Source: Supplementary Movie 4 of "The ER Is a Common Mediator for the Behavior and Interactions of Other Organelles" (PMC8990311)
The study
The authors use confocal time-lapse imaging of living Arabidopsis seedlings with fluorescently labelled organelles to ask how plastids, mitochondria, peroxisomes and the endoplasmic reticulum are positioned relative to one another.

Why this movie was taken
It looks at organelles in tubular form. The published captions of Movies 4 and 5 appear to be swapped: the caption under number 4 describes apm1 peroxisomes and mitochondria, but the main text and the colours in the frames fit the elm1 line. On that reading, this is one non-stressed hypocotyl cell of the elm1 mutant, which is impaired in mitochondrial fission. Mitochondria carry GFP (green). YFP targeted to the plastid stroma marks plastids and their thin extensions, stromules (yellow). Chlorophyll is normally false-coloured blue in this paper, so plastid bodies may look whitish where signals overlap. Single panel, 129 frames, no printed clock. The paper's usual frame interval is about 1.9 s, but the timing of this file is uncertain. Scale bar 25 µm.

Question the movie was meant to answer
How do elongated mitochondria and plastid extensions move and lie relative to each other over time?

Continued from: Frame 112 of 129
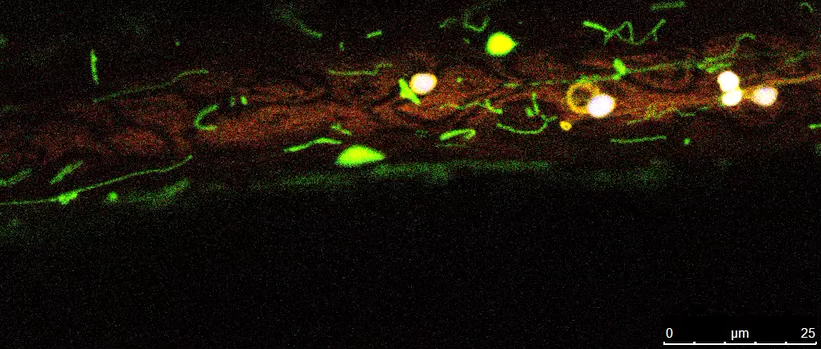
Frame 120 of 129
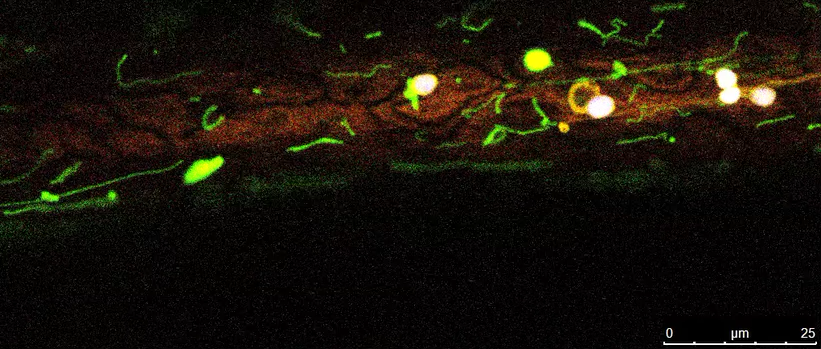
The first rounded mitochondrion runs back to the long mitochondrial thread, so a released contact site can be revisited. After a hesitant first frame it holds about 5 µm per frame, then stops within a single frame beside the thread's tip, having covered about 25 µm. A motor run ending abruptly at an anchor or recontact could explain the stop. The mitochondrial rod it passes stays put, while the thread's tip withdraws about 1.5 µm, mostly before its arrival, so it is not being pushed.

The second rounded mitochondrion first backs up almost 2 µm, then reverses and accelerates to about 3 µm per frame the opposite way, again suggesting independent motors.

The thin tubule bends upright at its leading end, taking an L shape. Its new arm is briefly visible beside the upright rod, which then tilts away and disappears, so the arm is not the rod fused on.

The hairpin travels about 6 µm to a branched-looking mitochondrion near the persistent stromule loop, made where the upright piece touches the arc again; overlap and fusion cannot yet be distinguished.

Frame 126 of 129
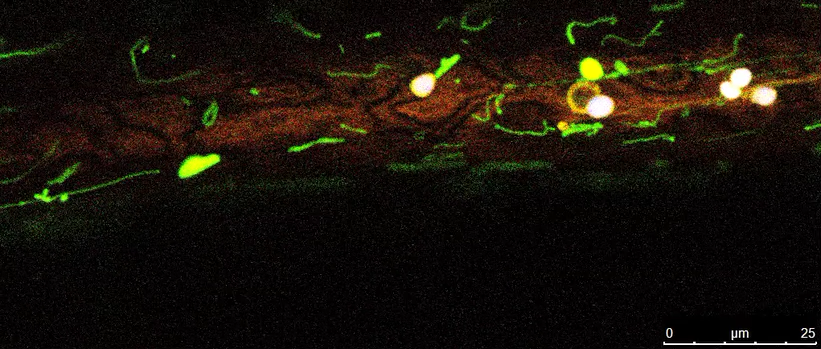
The hairpin passes along the branched-looking mitochondrion without joining it, which answers the question left open: their meeting was overlap, not fusion. Its loop creeps at about 1–1.5 µm per frame, then speeds up to over 5 and flattens, leaving an intact tubule of about 8 µm behind. The upright "branch" swings down within two frames to lie beyond a small YFP-rich body, which holds still and may mark a local anchor, though that is a guess.

A mitochondrion at a stationary plastid slides out of view on one side and emerges on the other as a rod of about 5 µm, still touching it. This fits a contact that moves over the plastid surface, although a track passing beneath would look similar.

The second round body advances about 9 µm and slows against the persistent stromule loop. The long thread's tip withdraws nearly 4 µm from its almost stationary partner, so recontact did not hold it. The plastid pair pivots roughly 50°.

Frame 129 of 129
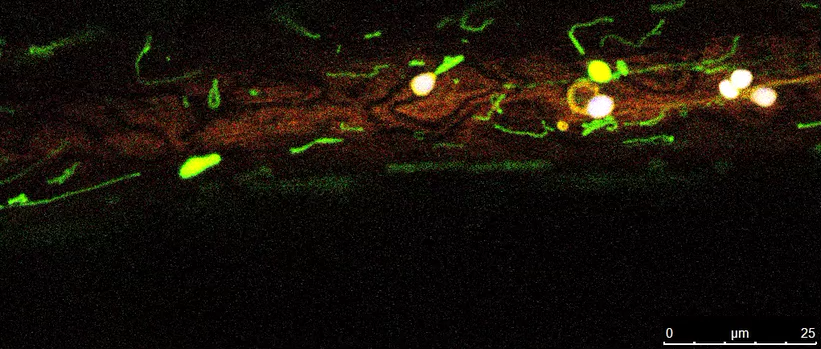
The cell ends with its plastids and stromule nearly still while mitochondria keep sliding and bending around them. The mitochondrion touching the small YFP-rich body pulls about 3 µm away, mostly in one frame, and its far end curls below the stromule-bearing plastid. The body does not move, so my guess that it anchors mitochondria finds little support; contact there is again brief. The plastid pair stays joined to its neighbour by the short YFP-positive bridge, a much longer-lived link than any mitochondrion has made with a stromule here.

Nearby, a zigzag mitochondrion and its short neighbour come to cross, enclosing a tiny loop. This could be one folded tubule or two overlapping ones, and fusion cannot be judged. The ring-shaped mitochondrion swings upright and narrows to a teardrop, another flexible coil.

The second rounded mitochondrion creeps just over 1 µm and stops without deforming the stromule loop. The long thread withdraws another 3 µm from its stationary former partner. Overall, mitochondrial tubules and stromules often lie close, probably guided by shared actin or ER, but move and reshape independently.

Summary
Long mitochondria and plastids move independently through this cell's thin cytoplasm, in stop-and-go runs that fit myosin pulling on actin, although neither is labelled. Neighbours often hold still or move oppositely, so bulk flow cannot explain the motion. Weak fission in elm1 probably keeps mitochondria long, but there is no wild-type comparison here. Times assume about 1.8 s per frame (228 s over 129 frames) and are uncertain.

The main stromule, about 26 µm long at first, slips slightly by frame 11, retracts from frame 15 (25 s) and forms a ring by frame 28 (48 s), which opens partway along it before the tip arrives. The ring closes on its plastid by frame 51 (90 s) and persists to the end. The plastid pair passes over a still mitochondrial rod and back, makes a 25 µm run by frame 51, pauses beside the stromule-bearing plastid, leaves around frame 87 (155 s), and closes on the next plastid along a YFP-positive strand, which is a 2 µm bridge by frame 110 (195 s). Mitochondria slide, fold, uncoil and cross throughout. A swollen mitochondrion rides along the longest thread, separates by frame 96 (170 s), and returns near it by frame 120 (210 s).

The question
The movie largely answers this for the main stromule. Mitochondria and the stromule often lie close and roughly parallel, but move and reshape independently. The stromule shortens and loops while the mitochondrion beside it barely moves (frames 11–33); that mitochondrion later opens beside an unchanged loop (frames 99–106). Plastid bodies form longer associations: one nearly stationary plastid has an adjoining mitochondrion in frames 1, 33, 73 and 99, and one still touches it, on another side, at frame 129. The travelling pair carries a mitochondrion (frames 6–11) but has probably lost it by frame 15. The steadiest coupling is among plastid structures: a YFP-rich bead stays about 6–9 µm from the pair through frames 1–46, in both directions of travel. With one long, clear stromule, a few faint or cut-off ones, one optical plane, and actin and ER unlabelled, the movie cannot separate tethering from shared tracks.

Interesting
1. The stromule retracts into a loop that lasts about 100 frames. The envelope may fold or widen around an anchor or unlabelled organelle. Elsewhere, stromule retraction and local bending follow contacts with the ER (PMC10726010). I am confident of the loop, but not its cause. Three-dimensional imaging with envelope, ER and peroxisome markers, plus actin disruption, would test this.

2. Three rounded bodies 4–5 µm across carry the mitochondrial GFP and no chlorophyll; their YFP signal is only what ordinary mitochondria show too, except where GFP saturates. They are probably giant mitochondria, which form in elm1 and wild-type seedlings short of oxygen (PMC4585081), so mild oxygen shortage under the coverslip is possible. Single-marker lines, a membrane-potential dye and imaging in aerated medium, with wild type for comparison, would test this.

3. Two touching plastids stay together through runs and pivots, seem to carry a thin stromule, and end joined to a third by a YFP-positive bridge. The pair may be finishing division, or be held by ER or membrane; the bridge may be a stromule of either side. I am fairly sure of the strand, not of continuity: photoconversion has shown no protein exchange between plastids whose stromules touch (PMC4719081). Photoconverting stroma in one plastid here would test it; an FtsZ marker would test division, and an ER marker with electron microscopy would test tethering.

